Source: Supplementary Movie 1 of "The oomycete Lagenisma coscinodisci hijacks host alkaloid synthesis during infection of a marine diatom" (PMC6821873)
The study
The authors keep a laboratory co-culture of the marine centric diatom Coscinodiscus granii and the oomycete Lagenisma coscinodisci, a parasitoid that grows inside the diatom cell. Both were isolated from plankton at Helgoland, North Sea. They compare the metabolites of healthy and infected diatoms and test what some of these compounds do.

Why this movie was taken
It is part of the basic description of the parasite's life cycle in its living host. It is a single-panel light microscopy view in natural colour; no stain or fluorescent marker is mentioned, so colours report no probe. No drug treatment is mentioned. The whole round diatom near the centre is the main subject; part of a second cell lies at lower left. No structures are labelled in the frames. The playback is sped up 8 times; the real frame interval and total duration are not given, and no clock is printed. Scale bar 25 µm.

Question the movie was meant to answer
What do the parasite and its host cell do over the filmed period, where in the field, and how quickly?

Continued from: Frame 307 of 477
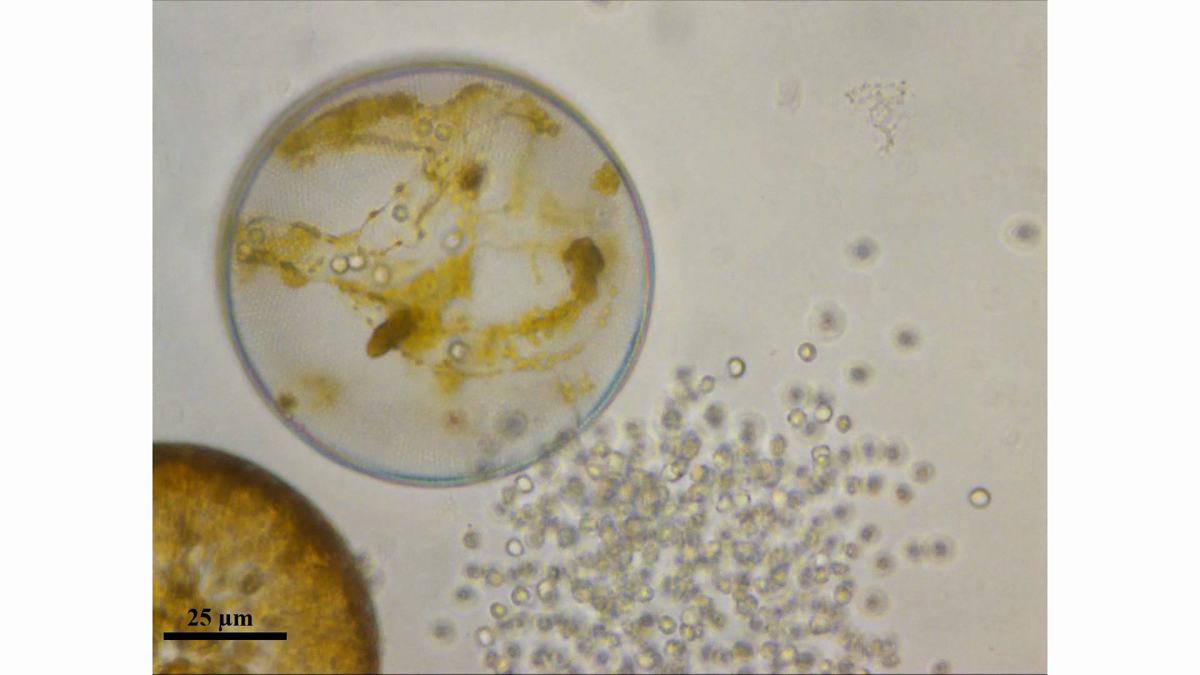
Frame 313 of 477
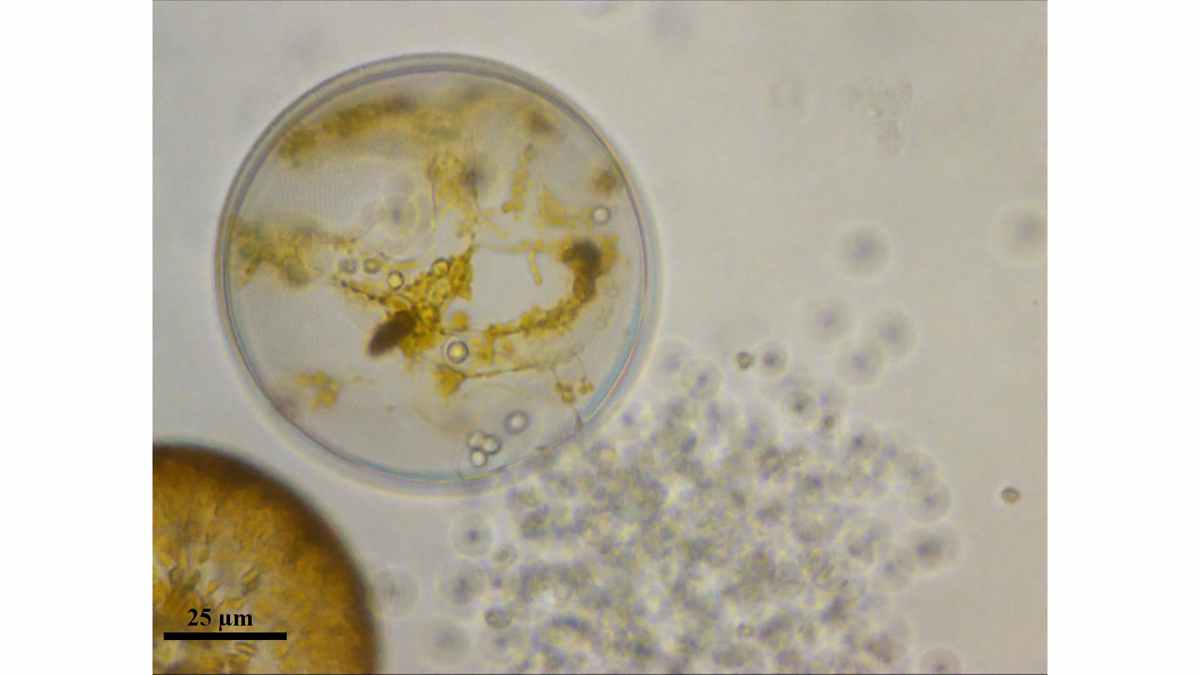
The sporangium has almost emptied the chamber behind its exit, and a few spores are still draining out. As focus returns to this depth, the exit sac holds only about four spores, three of them huddled at the shell margin, against roughly a dozen at frame 180. One spore edges toward the exit over frames 310–312 and is gone by 313, probably discharged, although its passage isn't resolved. The slowdown I described earlier was therefore not the end of discharge. More spores remain along the central strands and one near the far margin, so the supply is thin but not exhausted.

Outside, the farthest spore travels about 6 µm outward in small, steady steps, while another at the cloud's edge moves about 7 µm toward a neighbour in a different direction. Such unlike paths favour self-propulsion over bulk flow, probably by weakly beating flagella that are not resolved. The cloud's blurring is focal, and the neighbouring diatom shows no clear change.

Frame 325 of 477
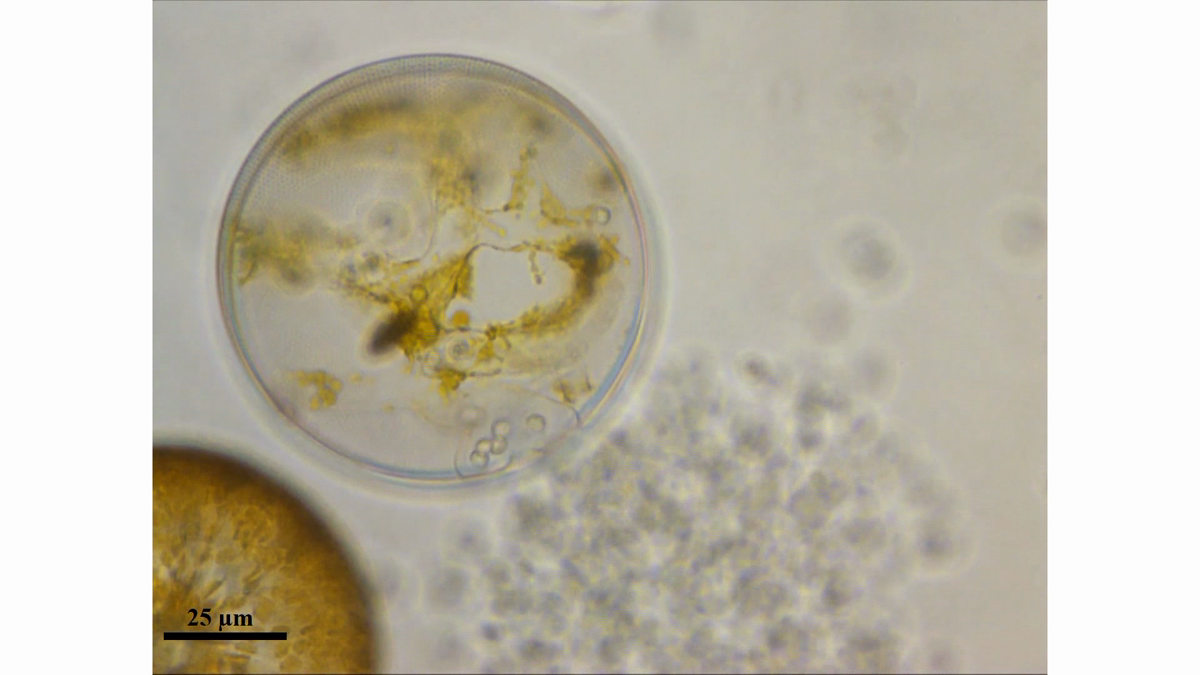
The sporangium's exit chamber still holds its shape while it drains only trickles of spores. As the focus settles at its wall, a fine boundary rounds off at the inner end of the exit sac and converges on the exit around mostly clear space, strengthening the case for a wall that doesn't collapse. One spore inside drifts about 4 µm toward the exit without passing it. At least five spores are now visible in the sac, so my count of about four was probably a minimum; a late arrival from another lobe is also possible.

Outside, the farthest spore continues outward and reaches the edge of view by frame 321–323, then is gone at 325, probably having left the field. Another at the cloud's host-facing edge jostles in place. This contrast suggests spores becoming motile at different times, though local flow is not excluded and no flagella are resolved. The wider cloud blurs through refocusing, as do spores in the central strands. The neighbouring diatom appears unchanged.

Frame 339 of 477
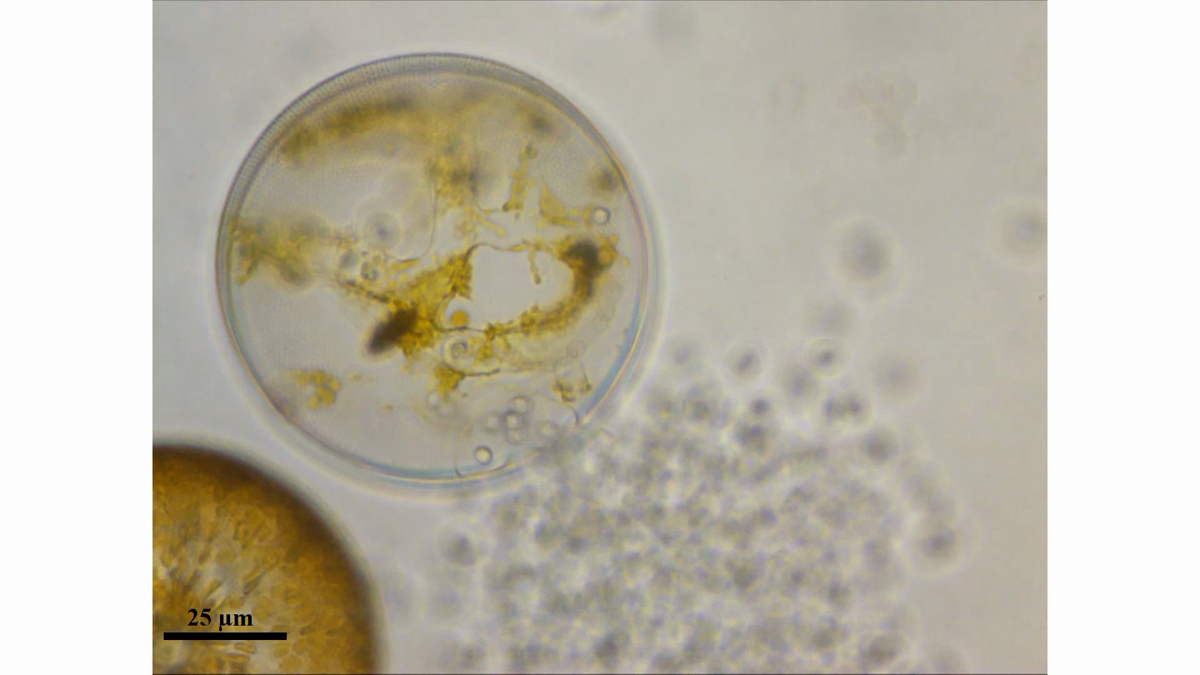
The last spores in the exit chamber now seem to be moving by themselves rather than being pushed out. The huddle at the shell margin breaks up: about three of its spores move roughly 5–8 µm inward and toward the exit side, regrouping loosely by frames 332–337, while one stays at the margin. Neighbours separating like this inside one chamber are hard to explain by pressure or uniform flow, so weak flagellar motility is probably taking over from the pressure that may have driven the early discharge. Local eddies remain possible. At least five spores are still in the sac and none clearly passes the tube, so there is motion but no confirmed release.

Outside, spores loosen at the cloud's host-facing edge, shifting from frame to frame, some as doubled outlines. Several more stand apart by frame 339, partly through slight refocusing. Larger blurred bodies nearby stay fixed, again arguing against bulk flow, yet no spore swims off. The spore near the host's far margin and the neighbouring diatom show no clear change.

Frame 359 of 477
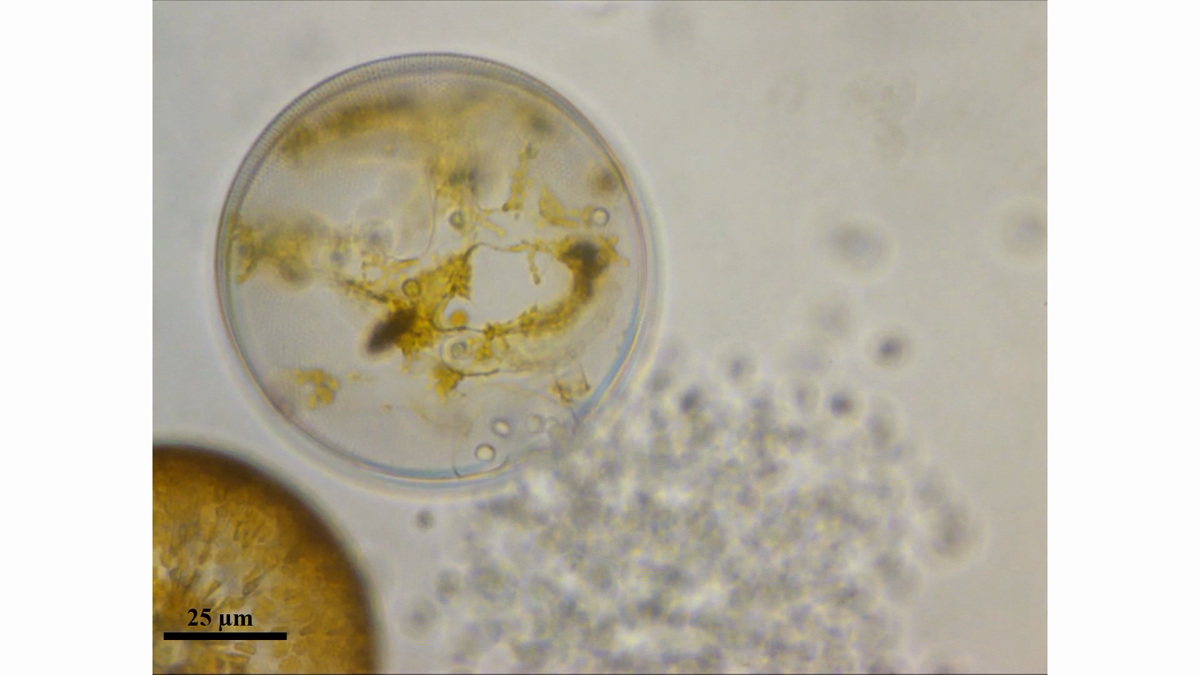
The sporangium's remaining spores are still working their way out, while released ones become more mobile. In the exit sac, the loose group lines up toward the tube around frame 346, when about six spores are present, and thins to about four by 359. One or two have probably left, though no passage is resolved. Farther in, a spore travels roughly 8 µm along the strand toward the host's centre, and another comes into view higher in the strands by frame 356. The remote lobes thus still feed the connecting passages one spore at a time.

Outside, spores at the outer edge appear as streaks around frames 346–349, where successive positions are averaged into one image. One then stands apart and moves about 5 µm farther out by 359, consistent with intermittent flagellar beating, though no flagella are resolved. Another sits in the gap beside the healthy diatom without touching it. One blurred body I called fixed now doubles and shifts, so it is probably an out-of-focus spore and a poor reference for flow. A second stays put.

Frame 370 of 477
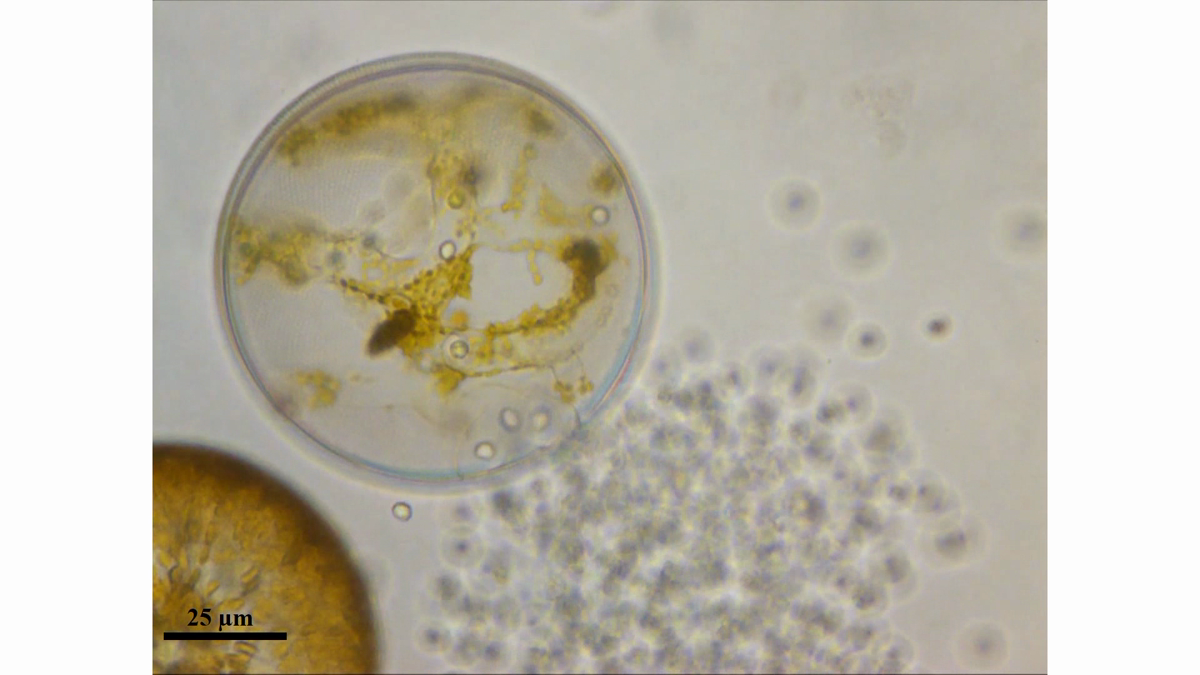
Released spores are dispersing one by one while the sporangium feeds its last spores toward the exit. At the outer edge, one spore moves about 11 µm outward in steady steps. One blurred body near it, until now a single elongated shape, resolves into two spores: one travels about 15 µm away past the host's flank, while its partner barely moves. My earlier use of these bodies as fixed debris was therefore unsafe, although the most distant one still stays put. Near neighbours parting like this favours self-propulsion, probably by intermittently beating flagella, which are not resolved.

A spore in the gap shifts about 5 µm closer to the healthy diatom without touching it; a single path can't show attraction.

Inside the host, a spore slides roughly 6 µm down a strand toward the central clear area. The exit sac falls from about four clear spores to three, so one has probably left, though overlap or focus could hide it. Two others remain stationary, suggesting uneven motility or trapping.

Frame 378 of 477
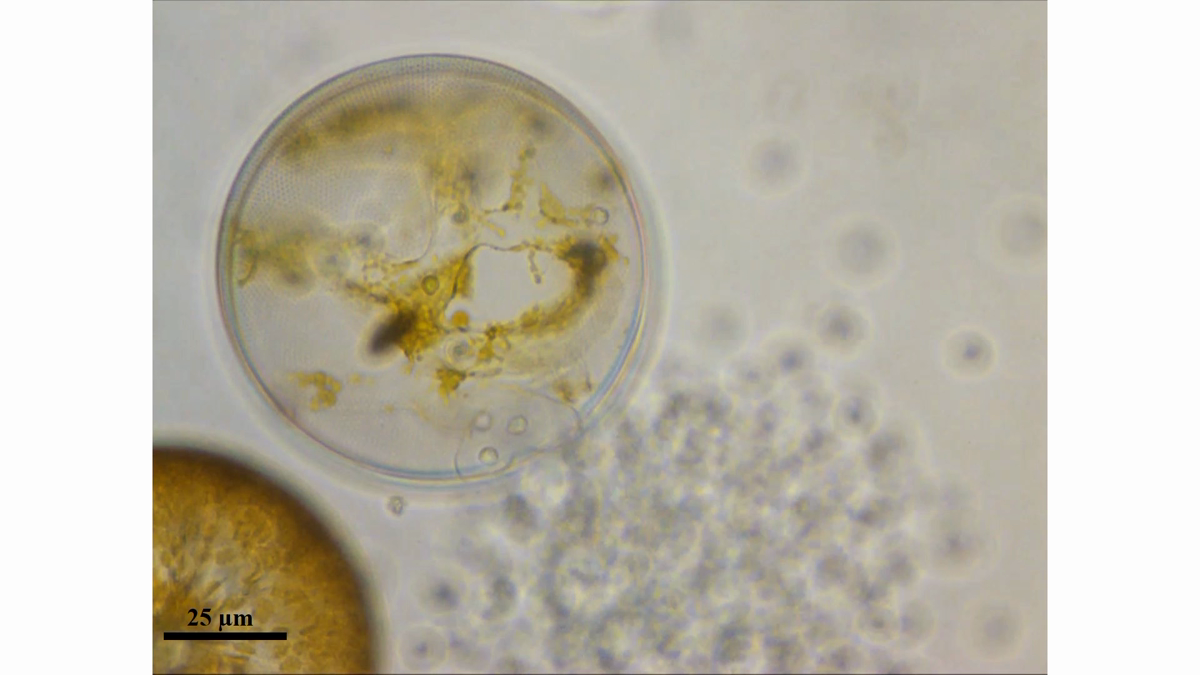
The emptied sporangium is acting as a walled channel that its last spores pass through singly. Focus now sits on the exit sac's wall, a thin, rounded membrane-like outline tapering to the tube, and similar fine boundaries outline a remote lobe and the central clear area. This extends the case for a non-collapsing wall to more of the thallus.

One spore slides about 8 µm along the central strand. The exit sac holds three spores at both ends of the interval, but not the same three. The one nearest the tube drifts to its inner end by frames 376–377 and is gone at 378. Meanwhile another enters the sac from deeper inside at about 374 and moves roughly 9 µm, so loss and refilling are now one spore each. The passage through the tube itself isn't resolved. The third spore, at the shell margin, stays put.

Outside, a spore curves about 8–9 µm farther from the cloud. Another near the host's flank holds still until about frame 375, then moves roughly 9 µm, while its neighbour stays. Pausing and turning independently fits intermittent flagellar swimming better than flow, though no flagella are resolved. The main cloud blurs through refocusing. The spore in the gap makes no contact with the healthy diatom, which appears unchanged.

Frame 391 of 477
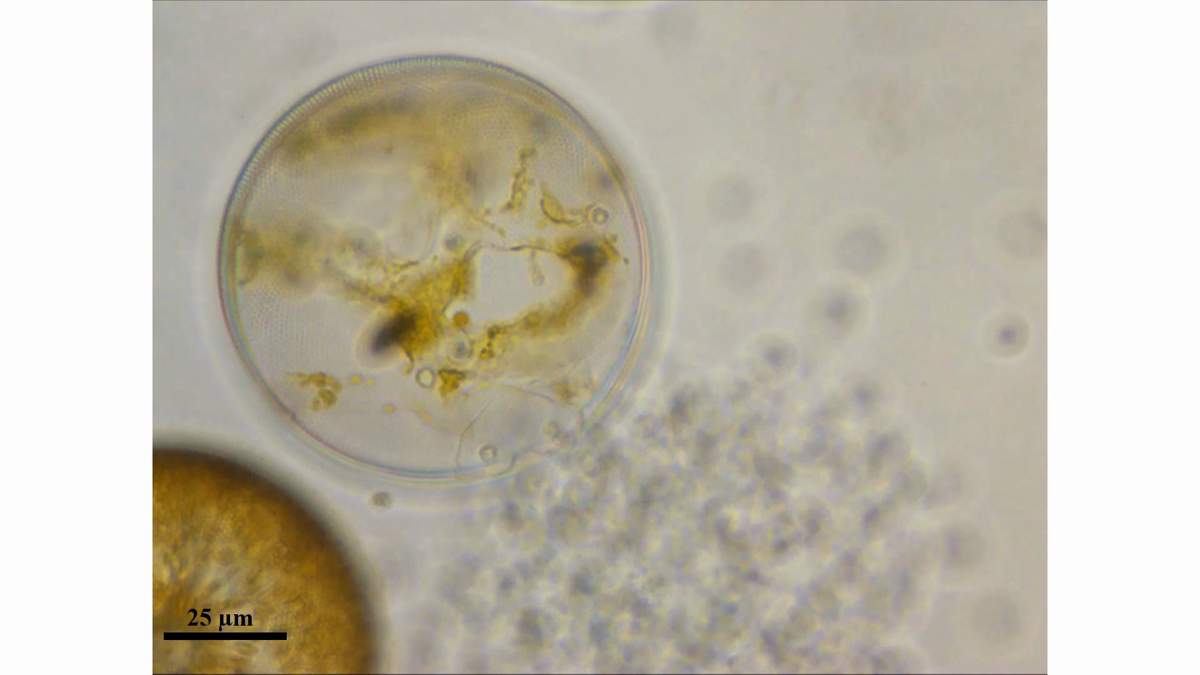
The sporangium moves its last spores through the exit chamber unevenly. Two of the three spores there pair up by frame 380 and travel together more than 10 µm toward the tube, reaching its inner end around 387–391. At least one is still faintly visible there and the other may be entering the tube, but no completed exit is resolved. The third has hardly left the shell margin, so it is probably trapped or inactive; uniform flow should have carried it too. Deeper in, one spore creeps about 5 µm down the strands, and another emerges beside the lower pigment strand, so the remote lobes still supply the exit.

Outside, two spores near the host's flank move roughly 11–12 µm in nearly opposite directions while a neighbour holds still, and the outermost one advances about 8 µm. Such conflicting paths strengthen the case for self-propulsion, although flagella remain unresolved. The spore in the gap shifts about 4 µm toward the healthy diatom, without contact, so attraction remains unproven.

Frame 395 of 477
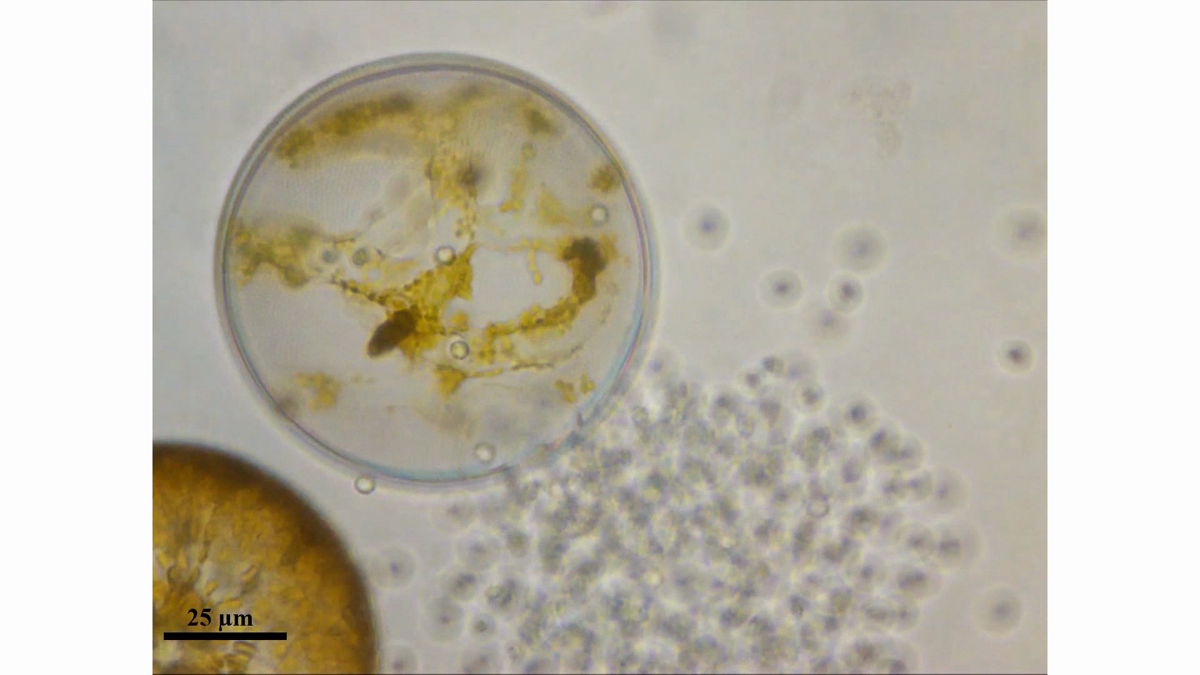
The exit chamber has probably released another of its last spores. The spore at the tube's inner end is still there at frame 393 but gone at 394, while the inactive spore at the shell margin stays sharp, so focus alone is an unlikely explanation; the passage itself isn't resolved. Another spore moves about 6 µm along the strand toward the chamber by 394, so resupply continues. As focus deepens, several spores become clear in the central strands and remote lobe, so the sporangium is not yet spent.

Outside, two spores beside the host's flank part steadily: one moves about 8 µm toward the dead shell and the other about 9 µm away, while a third holds still. This again favours self-propulsion over flow. The spore in the gap moves about 4 µm to the dead host's rim, gaining little on the healthy diatom, which weakens the hint of attraction in its earlier path. The cloud's individual spores sharpen through refocusing, not sudden dispersal, and the healthy diatom shows no clear change.

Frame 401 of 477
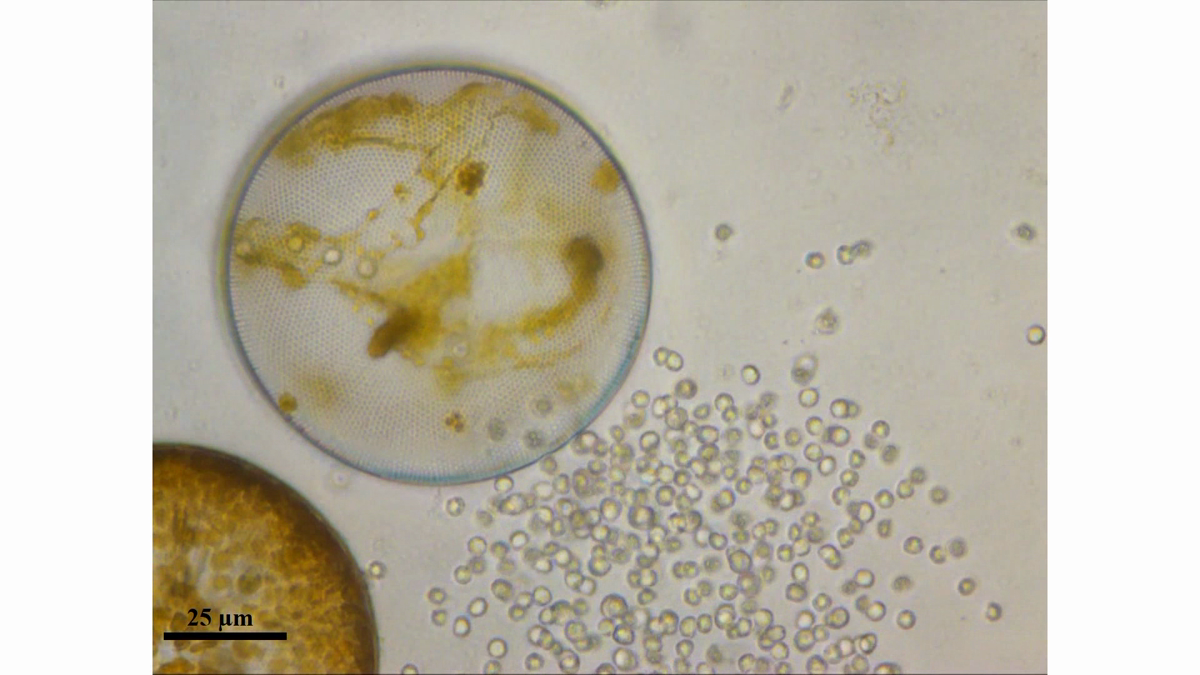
The parasite's released spores have separated into a loose swarm, and a few at its fringe are dispersing while most stay near the exit. Refocusing resolves well over 200 spores, mostly round and similar in size. They span about 115 µm, against roughly 105 µm at frame 260, so dispersal from the crowd remains slow.

Beside the host's flank, two spores move about 8–9 µm toward a stationary spore and end up beside it, while an outlier advances about 5 µm. The paths run broadly the same way, so weak flow is harder to exclude here. The stationary body may be stuck to the glass, though self-propulsion still fits the earlier opposing tracks better.

One spore drifts about 4 µm to sit beside the small body fixed on the healthy diatom's rim. The spore that touched this rim around frame 303 is no longer there. Attachment of the new visitor isn't visible, and the diatom's plastids look unchanged.

Inside the host, at least three spores remain in the remote lobe with little movement. As focus deepens past the exit sac, its one spore at the shell margin fades, while other bodies near the exit become clear at the depth of the glass. These are probably released spores beneath the shell, so the sac itself looks almost empty.

